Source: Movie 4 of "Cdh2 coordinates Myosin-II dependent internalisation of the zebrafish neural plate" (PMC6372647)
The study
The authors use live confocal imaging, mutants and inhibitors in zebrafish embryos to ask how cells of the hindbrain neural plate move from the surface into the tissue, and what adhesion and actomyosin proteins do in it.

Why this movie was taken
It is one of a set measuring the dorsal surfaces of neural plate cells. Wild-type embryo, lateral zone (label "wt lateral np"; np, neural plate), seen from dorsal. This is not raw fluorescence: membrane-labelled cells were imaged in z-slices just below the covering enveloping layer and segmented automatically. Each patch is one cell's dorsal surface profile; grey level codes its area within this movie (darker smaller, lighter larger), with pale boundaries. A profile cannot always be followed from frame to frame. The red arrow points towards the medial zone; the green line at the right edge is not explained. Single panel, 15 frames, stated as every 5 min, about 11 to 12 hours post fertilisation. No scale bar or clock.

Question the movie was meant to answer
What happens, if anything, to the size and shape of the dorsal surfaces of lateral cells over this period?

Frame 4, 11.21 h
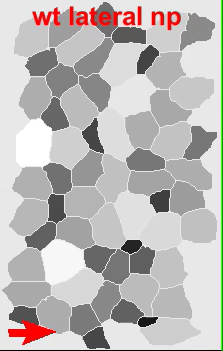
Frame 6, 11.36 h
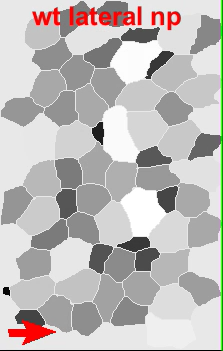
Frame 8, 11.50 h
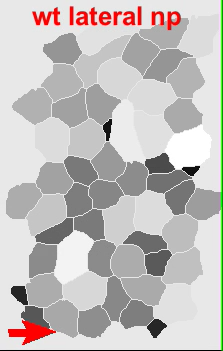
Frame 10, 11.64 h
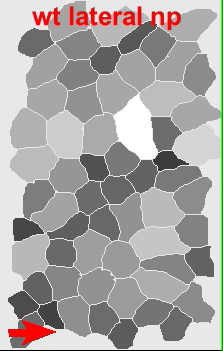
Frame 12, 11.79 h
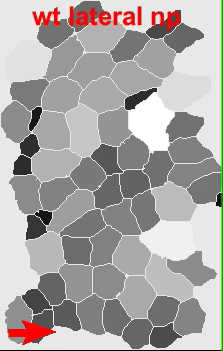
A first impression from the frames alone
A lateral cell shrinks to nothing at the surface, then apparently comes back. Seen: the face narrows over several frames to a thin remnant (frame 9) and is not outlined in frame 10. A tiny face appears between the same neighbours in frame 11 and widens to a bean-shaped face by frame 15. Inference: this is one cell whose near-complete withdrawal reversed, so a very small apex would not by itself commit a lateral cell to internalise. The missing step may be a ratchet, loss of junctions or endocytosis of apical membrane. Alternatives are a thin apex missed for one frame, or a different cell inserting at the same corner.

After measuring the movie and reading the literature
A tiny cell surface vanishes, then reopens
In the side region of a zebrafish embryo's future brain, one outlined cell surface shrinks almost to nothing, is missing for one frame, and a small surface then opens at the same corner and grows, but these drawn outlines cannot show whether it is the same cell coming back, another cell, or a slicing effect.

The decisive tests, raw membrane stacks and nuclei followed through depth, cannot be run on this movie of drawn outlines. What follows is one event in one movie.

Most lateral cells of the zebrafish hindbrain plate keep their dorsal profile between 11 and 12 h, while medial cells shrink and leave the surface. One small lateral face seems to shrink away and come back. The pixels bear this out. It peaks at about 19 um2 in frame 4 and falls to 2.7 um2 in frame 9. In frame 10 its neighbours meet at a clean junction. In frame 11 a face of 7.5 um2 sits at that junction and grows to about 18 um2 by frame 14. Frame 15 is weaker, because that step moves the tissue 21 px against 3-12 px elsewhere.

How unusual is it? Of 12 small interior losses flagged automatically, only two are clear real faces, this one and a face seen only in frame 11; the rest are boundary specks or under text. So one of two clear losses is followed by a face at the same place. That also removes an argument I had made for a different cell emerging. Another lateral face grows from about 5 to 30 um2 without ever disappearing. A tiny lateral profile can therefore grow, but that face was small from the start and may be a cell emerging.

The best account is one cell with a thin neck missed for one frame, whose section then widened round its neighbour's corner. Profiles are sections 5-7 um below the covering layer, and even the large neighbour is undrawn in frame 13. Against it, the frame 10 junction is clean and no tissue-wide jump occurs there. A different cell, or a true closure and reopening, is not excluded. Cause and commitment are untested.

In Movies 3 and 8, no return was verified; automatic hits include mismatches, and none of four recovery tracks viewed was clear.

The paper partly contains the finding: the lateral panel of Fig 2c marked 60 min is movie frame 11, with an unexplained arrowhead on this face. The trajectory is not described in the text read, nor shown in Figs 1, 2, 4, 5 or 7. The nearest study opened, PMC12509490, reports oscillating, shrinking and expanding superficial cells at 5-10% amplitude. What remains new is a single near-zero profile followed by a returning face.

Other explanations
1) Real near-complete closure that reversed, same cell (about 0.2). For: shared junction; superficial cells oscillate. Against: reported oscillations are 5-10% of area with a 2-3 min period (PMC12509490), far smaller than this; no depth data.
2) A different cell emerged at the vacated corner (about 0.2). For: the plate is 3-6 cells deep; another lateral face grows from about 5 to 30 um2, which would fit a cell emerging; the new face widens along a different edge. Against: it must open at exactly the junction emptied one frame earlier. My earlier argument that small faces appear about as often as they vanish is withdrawn: most of those counts are boundary specks or text.
3) Pure segmentation error with an unchanged apex (about 0.05). Against: monotone fall in frames 4-9 and growth in 11-13; it could explain frame 10 alone.
4) Uneven sampling: 14->15 is probably a longer interval. It inflates the last step only.

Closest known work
Nearest opened: PMC12509490 (passages). Same tissue and stage; superficial cells oscillate, some while shrinking, some while expanding, amplitude 5-10%, period 2-3 min; 12 of 53 neighbour pairs were separated by an intercalating cell. Left as new: one lateral profile going to about zero and a face returning at the same junction, on a scale of tens of minutes.
PMC7846805 (opened in passages): zebrafish forebrain; cells re-expand between constrictions with decreasing amplitude, 45 s period. No loss and return in the passages read.
PMC10171865 (opened in passages): mouse streak cells constrict in pulsed ratchet fashion and ingress. No return in the passages read.
PMC8496789 (not opened, search abstract): rounded zebrafish epidermal cells are reintegrated in a mutant; loosely similar.

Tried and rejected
Tissue-wide slice jump or repeated frame at 9->10: rejected, ordinary ratios and shift. Trends from grey level: rejected, rescaled per frame. Automatic loss and appearance counts as a rate: rejected; the detector found the target, but most hits in the main movie are boundary specks or text, and in Movies 3 and 8 mismatches or unverified. Unlabelled blob hiding the face in frame 10: rejected at that junction. Narrowing from frame 3: the face peaks at frame 4. The second small face as an independent reversal: not accepted, because it starts small.

